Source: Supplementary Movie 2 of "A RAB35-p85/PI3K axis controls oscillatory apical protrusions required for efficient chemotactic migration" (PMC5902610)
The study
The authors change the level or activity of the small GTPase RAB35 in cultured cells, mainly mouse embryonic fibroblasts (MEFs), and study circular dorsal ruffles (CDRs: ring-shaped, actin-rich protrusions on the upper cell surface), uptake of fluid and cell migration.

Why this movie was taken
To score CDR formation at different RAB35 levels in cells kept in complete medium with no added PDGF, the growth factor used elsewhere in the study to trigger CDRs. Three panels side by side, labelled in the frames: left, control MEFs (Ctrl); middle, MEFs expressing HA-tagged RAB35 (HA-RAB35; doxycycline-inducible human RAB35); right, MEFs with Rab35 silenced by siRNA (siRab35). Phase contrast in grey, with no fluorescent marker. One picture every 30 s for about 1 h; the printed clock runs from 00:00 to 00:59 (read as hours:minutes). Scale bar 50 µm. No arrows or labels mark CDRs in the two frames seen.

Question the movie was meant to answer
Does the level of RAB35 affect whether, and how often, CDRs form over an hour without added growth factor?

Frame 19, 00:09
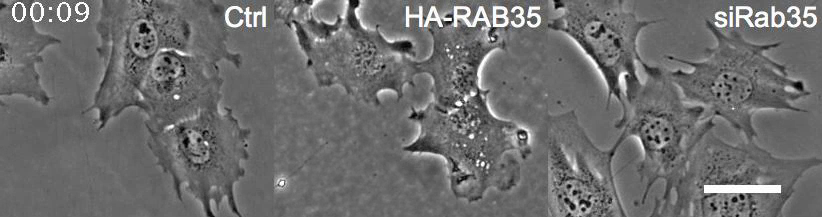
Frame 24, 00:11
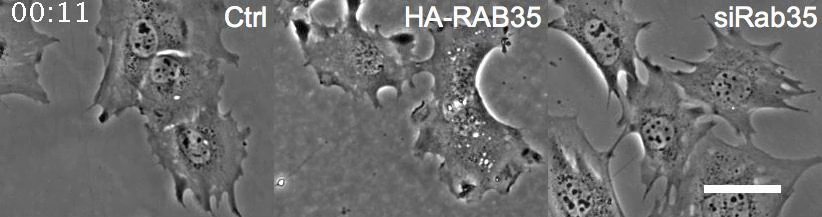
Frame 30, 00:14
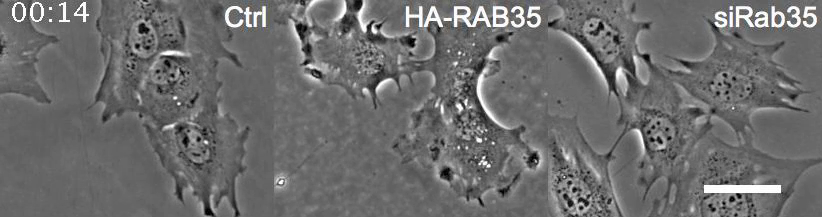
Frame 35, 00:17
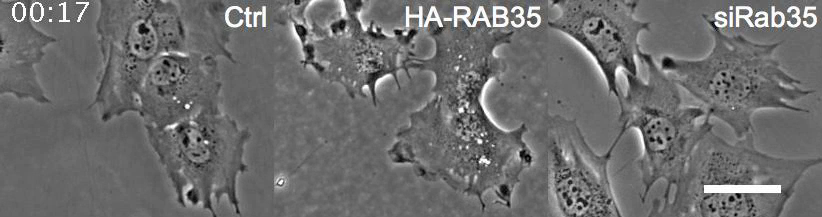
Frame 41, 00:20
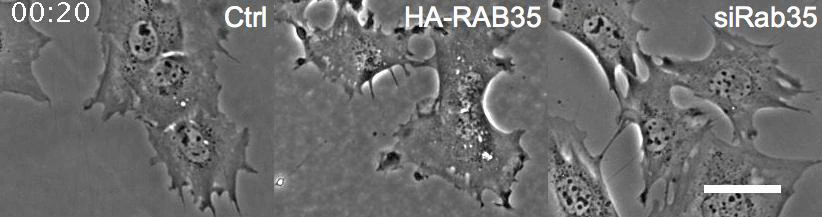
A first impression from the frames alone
Dorsal rings recur at one site, several leaving a bright vesicle. Seen: folds or rings arise in the same part of this one cell at about 00:07, 00:12, 00:30, 00:37 and 00:58, while the rest of its dorsal surface and its neighbours show none that stand out. Three episodes are followed by a new bright vesicle. At 00:37 the fold forms over the vesicle left by the previous ring. Established: macropinosomes and endosomes can carry active receptors and PI3K signals. Inference: a site may be re-excited, either by a cell-contact cue or by membrane or signals returned from the previous vesicle. Chance recurrence in thin dorsal cytoplasm is possible.

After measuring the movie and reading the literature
Membrane ruffles recur in one cell region
In one untreated mouse fibroblast, small ruffles rose on the upper surface five times in an hour, four of them within about 4 micrometres, but new ruffles did not generally start at the fluid vesicle left by the one before.

Against the first reading: only four of five episodes share a site, in one cell, and the proposed memory through the previous vesicle failed its test.

The events exist. In the middle control cell a small fold (frames 15-18), a ring that became a travelling fold (23-31), a ring (61-64), a second fold over almost the same spot (75-79) and a last ring (117-120) appear between nucleus and lower contact. They stand far above noise and change smoothly over several frames. Three of five are followed by new bright vesicles, at frames 30-31, 64 and 82; the first left none clear and the last is cut off. This is how circular dorsal ruffles close into macropinosomes, as the authors state, though no dextran was imaged here.

'One site' needs narrowing. Four onsets lie within 4.4 µm of their centroid; the fifth is about 29 µm away, and small unlisted folds at frames 35 and 60-62 lie elsewhere. The four are tighter than uniform placement (p 0.0015-0.0049, post hoc; up to 0.014 with one extra fold), but the spread of all five is compatible with chance in two of three masks.

Vesicle memory: one of three steps is close (3.8 µm); the others are 18.9 and 35.2 µm. Their mean is no closer than random (p 0.38-0.59). One coincidence is expected if two events share a favourable patch. Contact cue: onsets average 9.4 µm from the contact, not significantly closer than random (p 0.056 for the cell, 0.24 below the nucleus). One cell cannot settle it. Intervals of 4.5-21 min are irregular.

Same-region recurrence appears in 3 of 4 judged movies (Movies 6, 4 induced, and 1), all with RAB35 expression or PDGF; the uninduced cell in Movie 4 and Movie 3 did not recur. Movie 13 was too sparsely viewed to count. Unstimulated control recurrence therefore stays at one cell.

The paper reports same-location oscillation in RAB35-expressing cells and counts spontaneous CDRs in controls, with no arrows on the control stills. Bernitt and colleagues had already described CDRs re-appearing at the same position on unstimulated fibroblasts, in small regions, with the nucleus and edge bounding the area, and linked it to an active medium. Excitable actin in a confined patch is the best explanation, but here it is inferred. The finding is real, partial and ordinary.

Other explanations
(a) Previous vesicle re-excites the site: about 4%. Test run and against: only 1 of 3 vesicle-to-next-ring steps is close (E4, 3.8 µm; 2.9-4% of area closer). E3 starts 18.9 µm and E5 35.2 µm from the preceding vesicle; mean of the three 19.3 µm, p = 0.38 (cell) and 0.59 (below nucleus). In Movie 1 the second ring begins roughly 15 µm, by eye, from the first vesicle. Ablation or displacement: cannot be run.
(b) Contact cue: about 10%. Test run, not significant: onsets lie 7.7-13.1 µm from the lower contact (mean 9.4; area median 15.6 whole cell, 11.5 below nucleus), p = 0.056 and 0.24. The contact line is a fixed hand-drawn approximation. Other contacts in view show no rings. Many isolated and touching cells would be needed.
(c) Chance placement: for all five not excluded (mean-pair p 0.047-0.15); for the left four less likely (p 0.0015-0.0049, post hoc).
(d) Focus, compression or debris artefact: under 2%; folds evolve coherently and three leave persistent vesicles.

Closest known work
PMC4289068 (Bernitt 2015), opened, nearest: fibroblasts in fresh DMEM without growth-factor stimulation; CDRs re-appear periodically at the same position in small regions and avoid the nucleus; typical intervals 5-6 min. Same: unstimulated same-site recurrence. Different: ours is irregular, one MEF, with vesicles in view. Nothing substantive is left as new.
PMC5902610 (source), opened: same-location oscillation in HA-RAB35 cells, about 20 min.
PMC5481797 (Bernitt 2017), opened at search terms only: bistable front model of CDRs; passages returned did not mention same-site recurrence.
PMC5813501, not opened (abstract): PIP3/Ras self-amplification within a macropinocytic cup, not from an internalised vesicle to the next ring.
Searches for vesicle-to-next-ruffle feedback found no direct test.

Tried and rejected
Vesicle feedback: rejected as a general rule. Contact cue: not significant. Periodicity: rejected, intervals 4.5-21 min. Automatic counting of interior CDRs per panel: dominated by edge ruffles and moving cells, used only to confirm listed events. First nucleus tracker replaced by phase correlation. Phase correlation at the panel's left was unreliable because a moving cell fills it. Movie 13 as an independent control: too sparsely viewed to use.

